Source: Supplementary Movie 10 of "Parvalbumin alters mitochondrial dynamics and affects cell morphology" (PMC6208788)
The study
The authors use MDCK dog kidney epithelial cells in culture to ask whether the level of parvalbumin, a calcium-binding protein of the cytosol, affects mitochondria. They compare control cells, cells made to express parvalbumin, and expressing cells in which it was lowered again by shRNA.

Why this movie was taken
It is a higher-magnification view of a selected region from the live imaging of mitochondria. The caption does not say which of the three cell lines this region comes from. Cells carry mEOS2, a photoconvertible fluorescent protein targeted to mitochondria. Unconverted mitochondria are green; small chosen regions are lit with a 405 nm laser, which turns the protein there red. Where green and red signal overlap, the display looks yellow to orange. Laser scanning confocal, single panel, one image every 10 s for about 10 min; the clock printed in the frames runs from 0 to 590 s. Scale bar 4 µm.

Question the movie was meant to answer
How do individual mitochondria behave over ten minutes, in position, shape and colour, and in relation to their neighbours?

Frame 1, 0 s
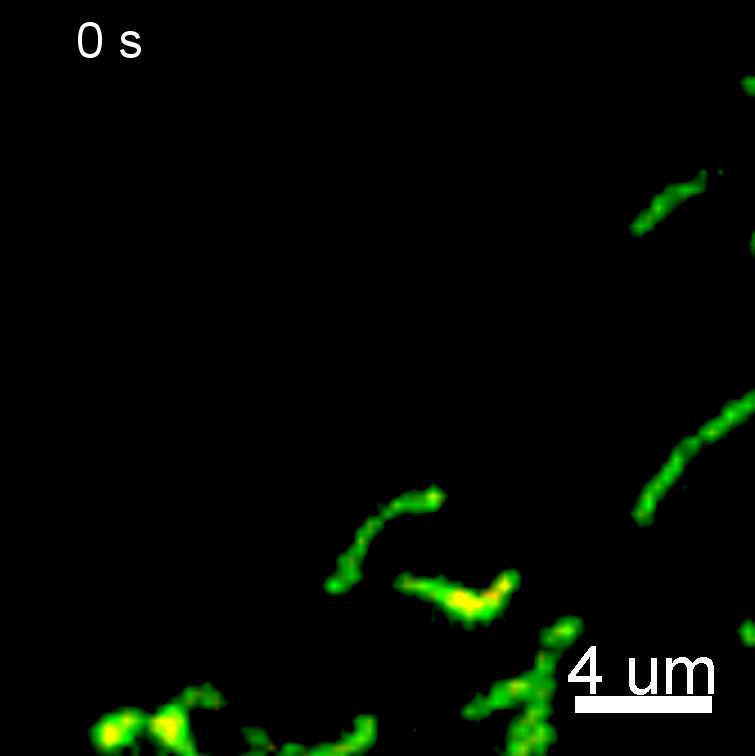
These mitochondria belong to an MDCK epithelial cell, where they make ATP and take up calcium. Mitochondria generally travel on microtubule motors, divide through Drp1 and fuse through mitofusins and OPA1. Calcium can halt transport through Miro and promote division through calcineurin acting on Drp1, so a cytosolic buffer such as parvalbumin could plausibly shift this balance. The region matches part of the wide movie of a cell in which parvalbumin was lowered again by shRNA, so alone it cannot test that. mEOS2 serves as a tracer: if a converted mitochondrion fuses with an unconverted one, their proteins should mix, whereas mere contact should leave each label where it was.

At the start the population is mostly separate, short to medium tubules, sparse here and more crowded at the lower edge, which faces the nucleus and its dense mitochondrial crowd; the opposite side faces thin peripheral cytoplasm. No mitochondrion clearly carries converted mEOS2 yet. The converted-channel signal in one bent, thick mitochondrion and in two rounded ones rises with their brightness, as it does in the crowd around the nucleus, so it is probably detector bleed-through from thick, bright organelles. About a micrometre or two from the bent one lies a slender curved tubule roughly 5 µm long, so the pair is well placed to reveal exchange once one is converted. This tubule narrows midway, as does the long one farther out; a narrowing may precede division, but one frame cannot show that.

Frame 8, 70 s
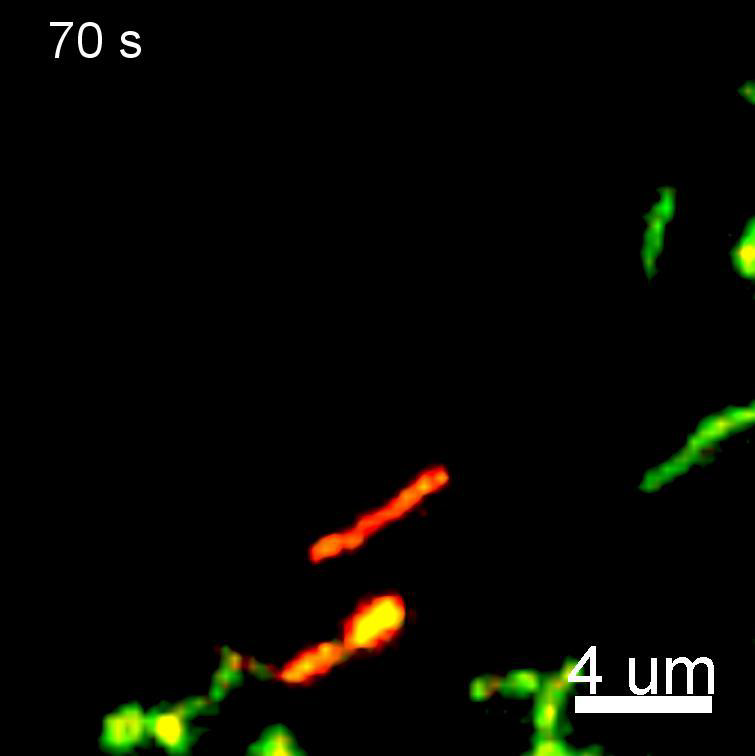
The laser has now converted mEOS2 in exactly this pair, between 0 and 10 s. Unconverted neighbours also brighten slightly in the converted channel from 10 s on, so a faint signal there is background rather than transfer.

The thicker mitochondrion has remodelled and travelled. Its end, still unconverted at 10 s, extends as a thin tail that carries dim converted protein at 20 s and strong signal by 30 s, as expected if mEOS2 mixes through one continuous matrix. In other cells a photoactivated matrix protein fills its mitochondrion within about 2 s [PMC3981180], so a tight neck or later outgrowth may have delayed this tip. The tail tip leads, then largely stalls while the swollen body follows, moving about 3 µm overall. Motors pulling the tip along a microtubule would explain this, though no motor or track is visible. By 70 s a narrow waist separates body from tail, possibly before division, but a link remains.

The slender mitochondrion straightens by 20 s, then stays nearby without touching its partner. The tail tip now meets an unconverted strand; clear transfer of label is not yet evident, so this is contact rather than proven fusion.

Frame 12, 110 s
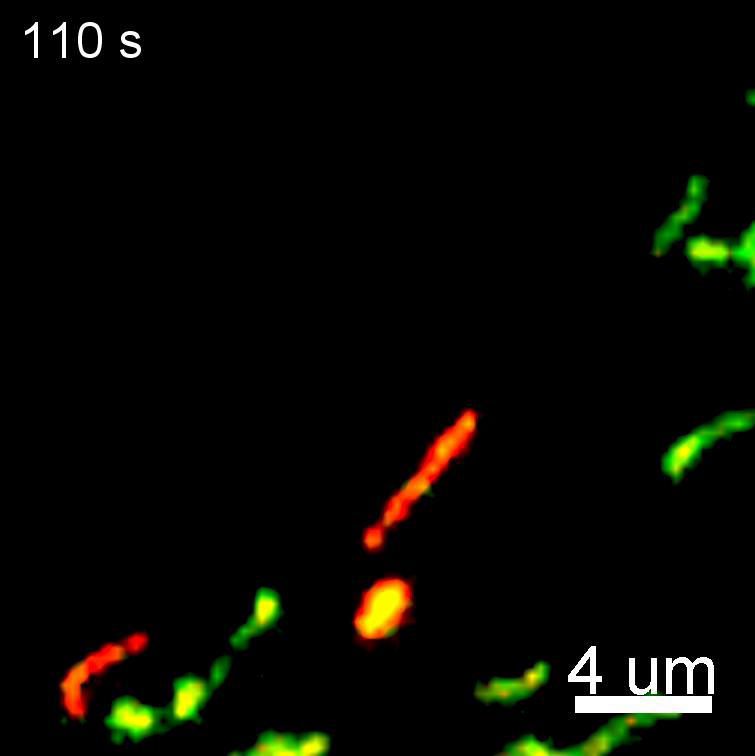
The thicker mitochondrion has divided at its waist. By 80 s the tail is free of the swollen body, and label had earlier spread through both parts, so they were probably one matrix rather than two touching organelles. Drp1 is the likely constrictor, perhaps helped by motor tension on the tail.

The daughters then differ sharply. The body rounds up and stays put, while the slender daughter runs about 6 µm in 20 s, roughly 0.3 µm/s and typical of microtubule motors, then stalls by 100 s and bends. On its way it overlaps the unconverted strand at 80 s and leaves it by 90 s. The strand shows no clear gain of converted mEOS2, so this was passage or brief contact without lasting fusion, though very small exchange cannot be excluded.

That strand then extends toward the swollen body and thins behind its tip by 110 s. The slender converted neighbour pivots; its constriction at 80 s reverses by 90 s, so its new terminal bead is not yet a proven division.

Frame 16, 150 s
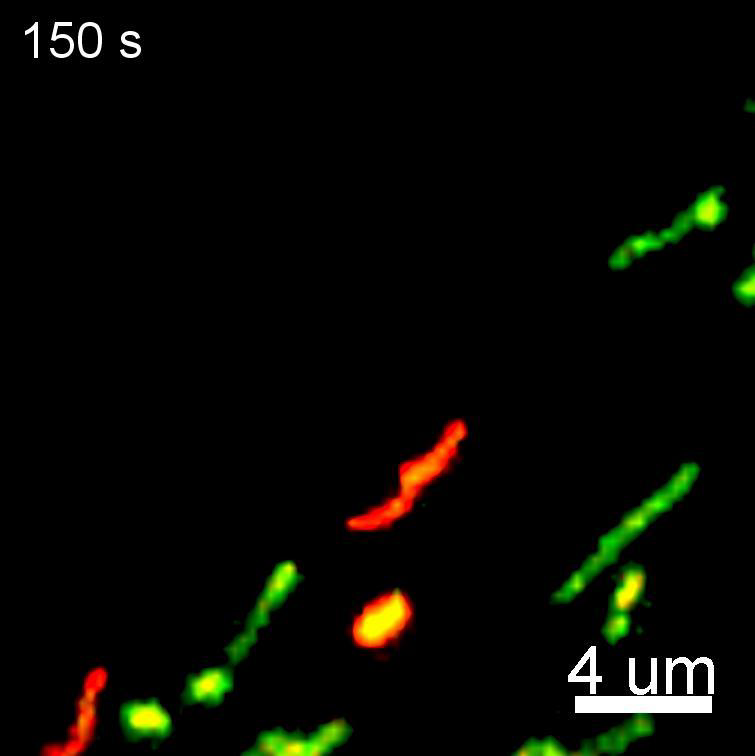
Transport and shape change now dominate, while converted mEOS2 stays in the same three mitochondria, so no exchange with unconverted neighbours is detectable. A long unconverted tubule slides in: its thin tip leads at up to about 0.2 µm/s between 120 and 140 s, its rear follows, and it slows by 150 s at a more even thickness, as expected if motors pull at the tip. A short neighbour travels roughly the opposite way, about 4 µm, turning to lie beside it without visible merging.

The slender converted mitochondrion beads into apparent segments at 120 s but is continuous again from 130 s, so its terminal bead was not a division. Constriction here is reversible, although brief loss of focus could exaggerate it. Farther out, two unconverted mitochondria meet at 130 s and then move as one tubule, suggesting end-to-end fusion that mEOS2 cannot confirm because neither is converted. The strand nearing the swollen body thickens again behind its tip, then at 150 s comes clear of the farther of two rounded bodies at its rear. Those two were already apart at 100 s, so this probably ends a contact rather than a division; the strand only narrows before the nearer one. The fast daughter drifts to the field's edge and partly past it.

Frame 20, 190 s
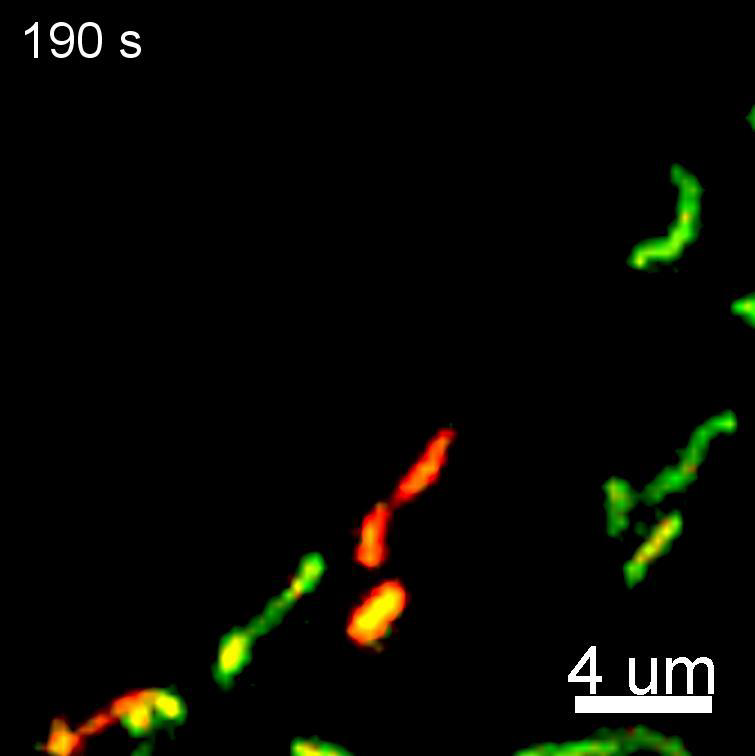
Neighbouring mitochondria now meet repeatedly, mostly without lasting fusion. The fast daughter turns back from the field's edge and reaches a rounded unconverted mitochondrion at 170 s, withdraws by 180 s and overlaps it again at 190 s. The rounded one, two-lobed at 180 s, shows no clear gain of converted mEOS2 while they are apart, so touching or overlap is likelier than matrix mixing. Brief "kiss-and-run" fusion, as described in other cells, did pass soluble matrix proteins (reviewed in PMC3981180), so it should have left some label behind. The daughter's rear looks more mixed, but overlap at the edge could explain that.

The slender converted mitochondrion swings an end against the swollen body at 170 s and backs off by 180 s. By 190 s it is pinched midway, and its earlier reversals argue against calling this division.

A short unconverted neighbour crosses the long tubule, leaves, curls back and straightens. The tubule's end near that contact then nearly detaches, a candidate division. The strand is clearly continuous with its nearer rear bead from 160 s, so its narrowing at 150 s was a constriction.

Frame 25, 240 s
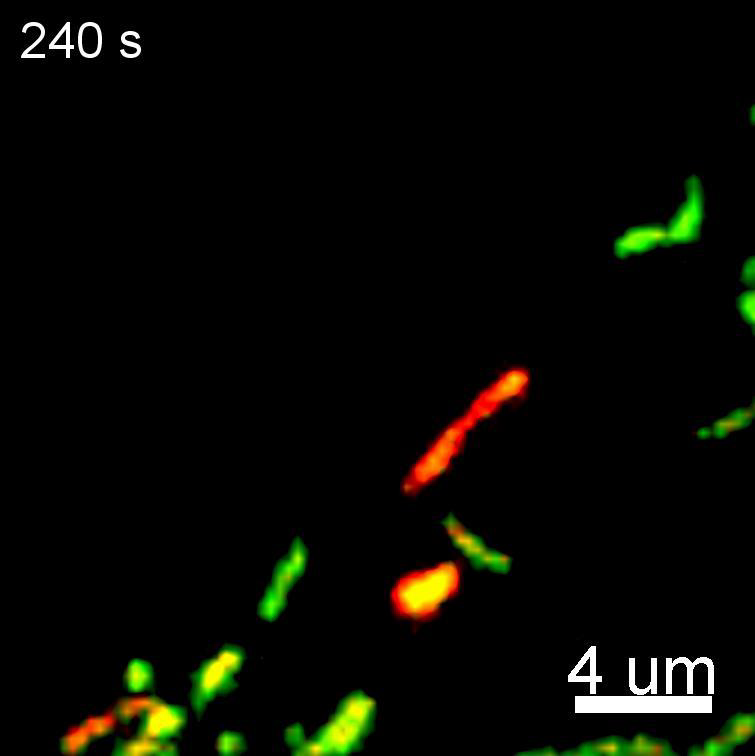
The strand near the swollen body has now divided from its rear bead. It stays joined while its front bends toward the body and withdraws. The link thins at 230 s, and by 240 s the halves lie about 1 µm apart, so this gap widens, unlike the strand's earlier reversible narrowings. Drp1 is the likely cutter.

Other pinches reverse. The slender converted mitochondrion evens out by 230 s and has moved outward 2-3 µm by 240 s. The long tubule's nearly detached end is continuous again at 200 s, which weakens my candidate division, before the tubule draws back to the field's edge.

Its short neighbour turns and travels about 5 µm toward the swollen body, at roughly 0.25 µm/s between 220 and 230 s, then slows beside it, probably as motors disengage or a tether holds. The two remain distinct. The fast daughter lingers among crowded unconverted mitochondria with its converted mEOS2 still largely confined to it. Unconverted signal over the daughter itself does rise from 190 s, which could be the first exchange but could equally be overlap in the crowd.

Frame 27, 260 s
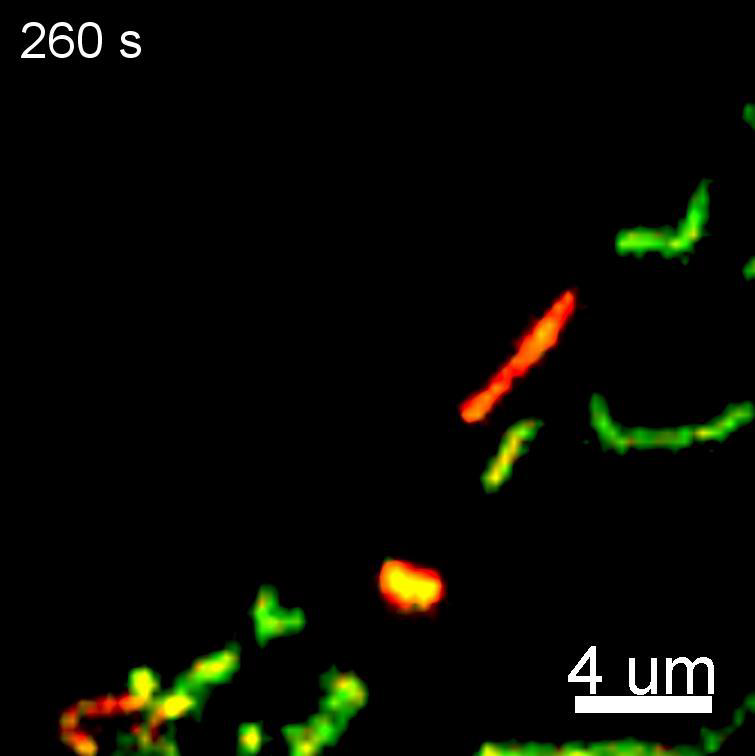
Directed transport now dominates. The slender converted mitochondrion moves outward about 2.6 µm, at 0.14 µm/s to 250 s and then 0.11 µm/s. Both ends advance together and its mid-waist evens out, so it is carried as one organelle; motors probably pull along its length. Its short unconverted neighbour turns off the swollen body by 250 s, then travels some 2 µm the same way, ending alongside the slender mitochondrion's rear, perhaps on a shared microtubule path. It leaves without clear gain of converted mEOS2, so that stay looks like contact or tethering.

The long unconverted tubule that had drawn back returns tip first. Its tip reaches nearly 0.3 µm/s after 250 s, then turns sharply, as if switching tracks.

The strand folds into a V but remains separate from its former rear bead, supporting division. That bead becomes continuous with an unconverted neighbour by 250 s, possibly fusing. The fast daughter curls into a hook in the crowd, where overlap makes any exchange unreadable.

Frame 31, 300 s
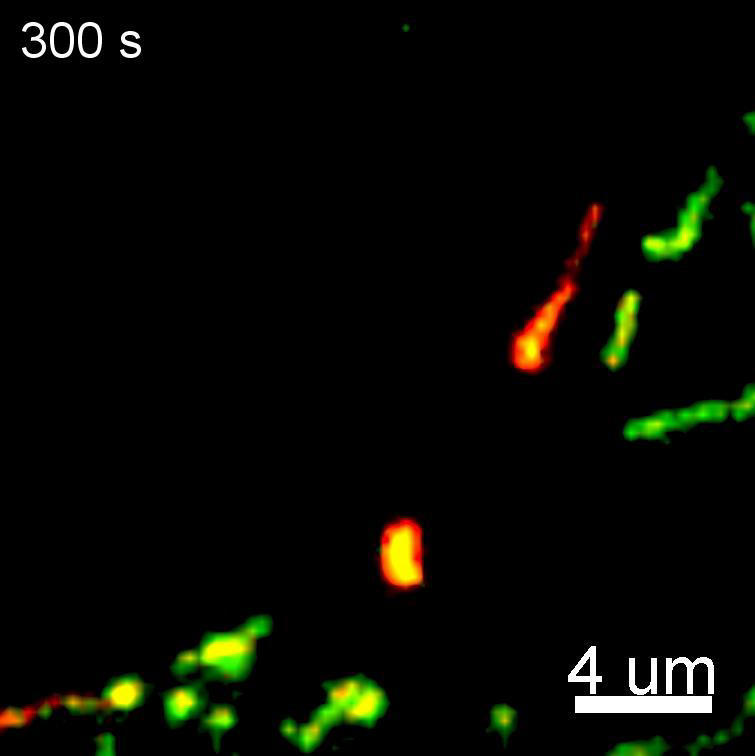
The slender converted mitochondrion now draws out a thin leading tubule. Its tip leads from 280 s and its rear follows, each advancing about 2.5 µm. Its length stays near 5 µm while matrix collects in the thick rear, as expected if motors pull mainly at the tip; a thin link remains, so it has not divided.

Its short unconverted neighbour travels to the long tubule's upturned tip, touches it at 280 s and meets it end to end at 290 s. By 300 s it has left outward at its original length, and the tubule's tip has straightened. This was brief contact, possibly kiss-and-run fusion, which mEOS2 cannot report between two unconverted mitochondria.

The strand draws back against its former rear group and merges or overlaps with it. The tubule that bead had joined splits into beads by 280 s, weakening lasting fusion. The fast daughter uncoils into a beaded thread touching a rounded neighbour, which gains no clear label. The thread itself carries more unconverted mEOS2 than before it entered the crowd, even where it lies clear of neighbours, so some matrix exchange there is possible. The swollen body merely turns and shifts about 1 µm.

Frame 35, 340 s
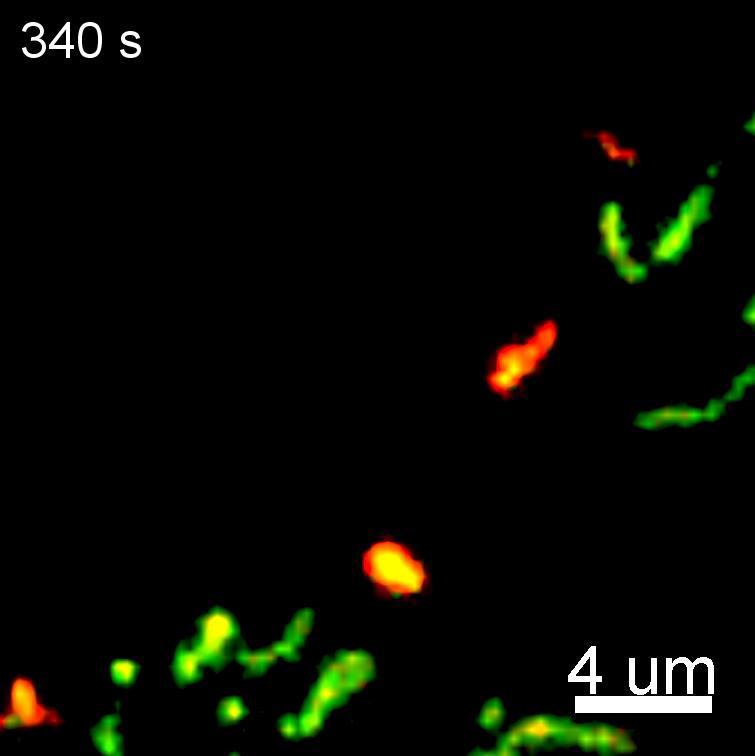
The slender converted mitochondrion has now divided. The thin link behind its leading tubule is gone at 310 s, and unlike its earlier reversible pinches, the gap keeps widening to about 5 µm by 340 s. The split is unequal: the thick rear keeps most of the converted mEOS2. Drp1 probably made the cut, with pull on the tip perhaps thinning the site. The leading daughter runs outward at roughly 0.1 µm/s until 320 s, then bends and stalls. The rear shortens, appears to fold on itself and slips back about 1 µm, as if released from tension.

Beside them, two unconverted mitochondria join end to end at 310 s and are separate again by 320 s, fitting kiss-and-run fusion or mere contact. The long tubule appears broken at 320 s but is continuous at 330 s.

The fast daughter withdraws from its rounded neighbour by 310 s and compacts by 320 s. The neighbour keeps no clear converted mEOS2, favouring contact over mixing. The swollen body only turns.

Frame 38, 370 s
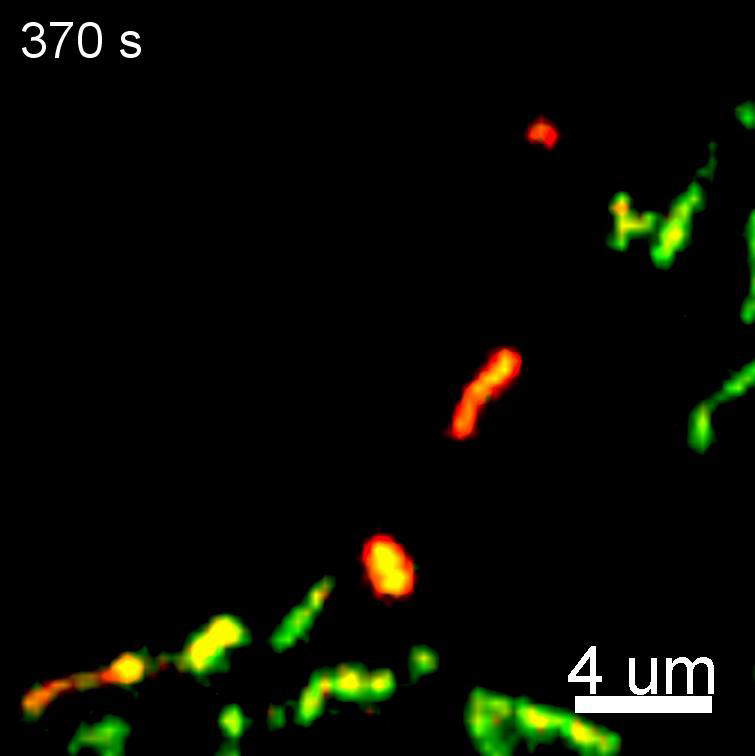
The fast daughter may now be fusing with a small neighbour. It uncoils by 350 s, reaching a small unconverted bead, and joins it by 360 s. By 370 s the bead carries clear converted mEOS2, and unconverted signal along the daughter's thread has roughly doubled since 350 s. This two-way change fits mitofusin- and OPA1-driven fusion, but the thread held a similar mixture around 290-330 s and overlap remains possible until they part. A faint link also reaches the bead's next neighbour.

Farther out, the smaller daughter of the slender mitochondrion stretches to a thin thread at 360 s, then gathers into a compact body by 370 s, advancing about 2 µm, probably because a motor-pulled tip leads and the rear catches up. The larger daughter unfolds and slides 1-1.5 µm back toward the swollen body, so the two are moving apart, as independent organelles would. The unconverted strand comes away from its old rear group and heads toward the swollen body.

Beside the smaller daughter, a bent unconverted mitochondrion rounds up at 350 s, then opens into a branched form touching its neighbour; fusion is untestable there. The long tubule's tip withdraws about 2 µm, swelling, then turns. The swollen body barely moves.

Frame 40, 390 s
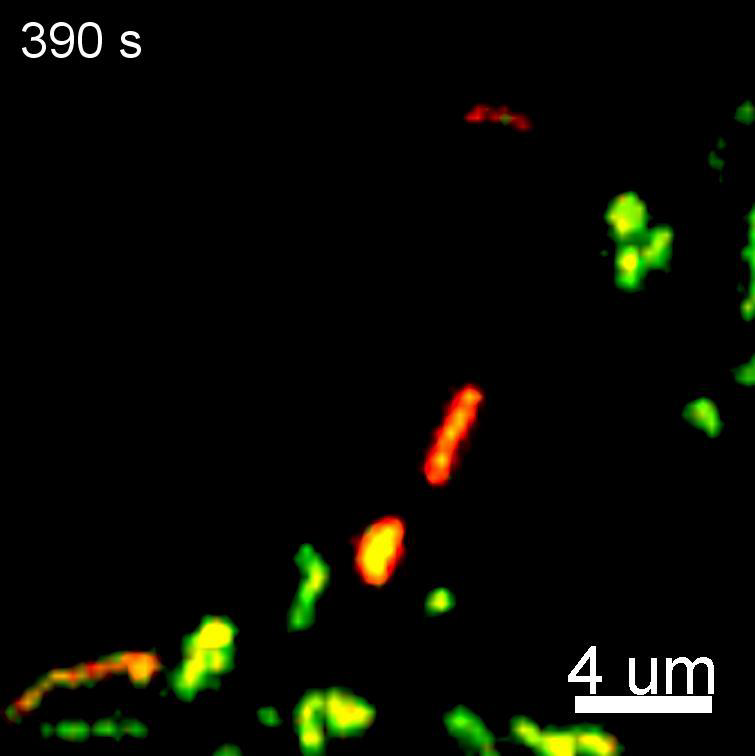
The fast daughter now gives firmer evidence of matrix fusion. The bead it joined never re-emerges as a separate unconverted body; by 390 s it is flattened into the thread's end, and converted and unconverted mEOS2 lie mixed along most of the thread. Passing overlap should have left the bead distinct, although the two have still not parted. The faint link to the rounded neighbour is gone by 380 s, and that neighbour shows no clear gain of converted protein, so it probably only touched.

Farther out, the smaller slender daughter stretches again into a thin thread, its tip leading by nearly 2 µm while its rear lags. The larger daughter straightens and slides back toward the swollen body, mostly after 380 s, but they remain apart.

A small unconverted bead jumps about 2 µm outward by 380 s, then slips back. The long tubule's tip narrows behind and separates by 390 s, a candidate division, though an earlier break there reversed. An unconverted tubule farther out also leaves a faint scrap behind as its thin outer tip detaches by 380 s and the tubule moves off.

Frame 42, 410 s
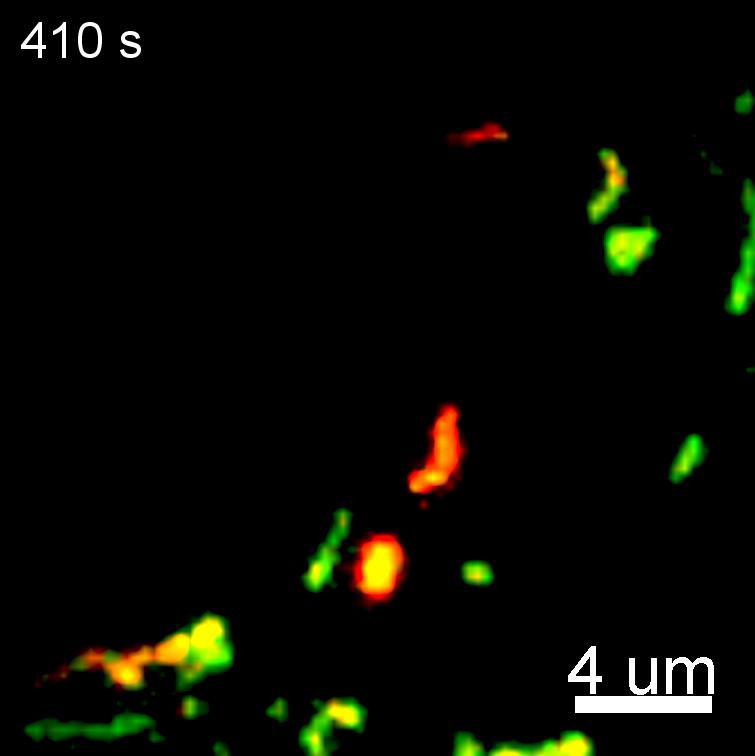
The fast daughter now re-engages its rounded neighbour. It gathers matrix toward its front while its rear thins, and by 410 s its leading end presses against the neighbour. The lobe at the junction carries both forms of mEOS2, but a narrow seam remains and most of the neighbour shows no clear gain, so this is docking, overlap or an early fusion. The thread stays mixed well behind the junction, consistent with its earlier fusion with the bead.

Near the field's edge, the long tubule's detached tip has probably divided off: it elongates, turns and moves about 2 µm away while the parent withdraws. The branched unconverted group resolves into two bodies, the outer one drawing out and the inner one straightening, then folding. The outer one's stronger converted-channel signal need not be transfer, since no converted mitochondrion touched it.

The slender pair stay apart: the smaller contracts and stalls, the larger bends. A beaded unconverted thread evens out, showing that beading too is reversible.

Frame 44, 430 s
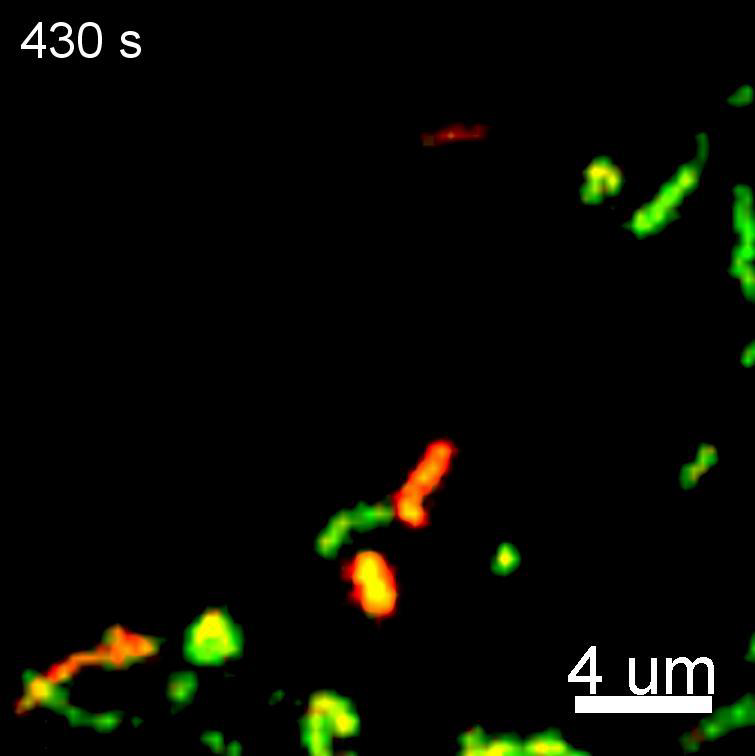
The fast daughter now lets go of its rounded neighbour. They stay docked at 420 s, but by 430 s a clear gap of nearly 1 µm separates them, and the neighbour holds no more converted signal than other unconverted mitochondria. Contact or tethering fits best. In other cells touching mitochondria can couple electrically without mixing matrix protein [PMC3981180], so such a meeting need not be idle. The withdrawn thread keeps about the same mixture of both mEOS2 forms as at 370-390 s and the bead has not re-emerged, so that fusion remains plausible. The daughter's rear meanwhile extends onto an unconverted thread, where the mixed signal could be simple crossing.

The unconverted strand leaves the swollen body's side and reaches the larger slender daughter, which slides about 1 µm toward it; they touch by 430 s without visible transfer.

Farther out, the folded inner mitochondrion stretches into a rod about 3 µm long with a thin tip, probably pulled by motors, while its outer neighbour rounds up, then curls.

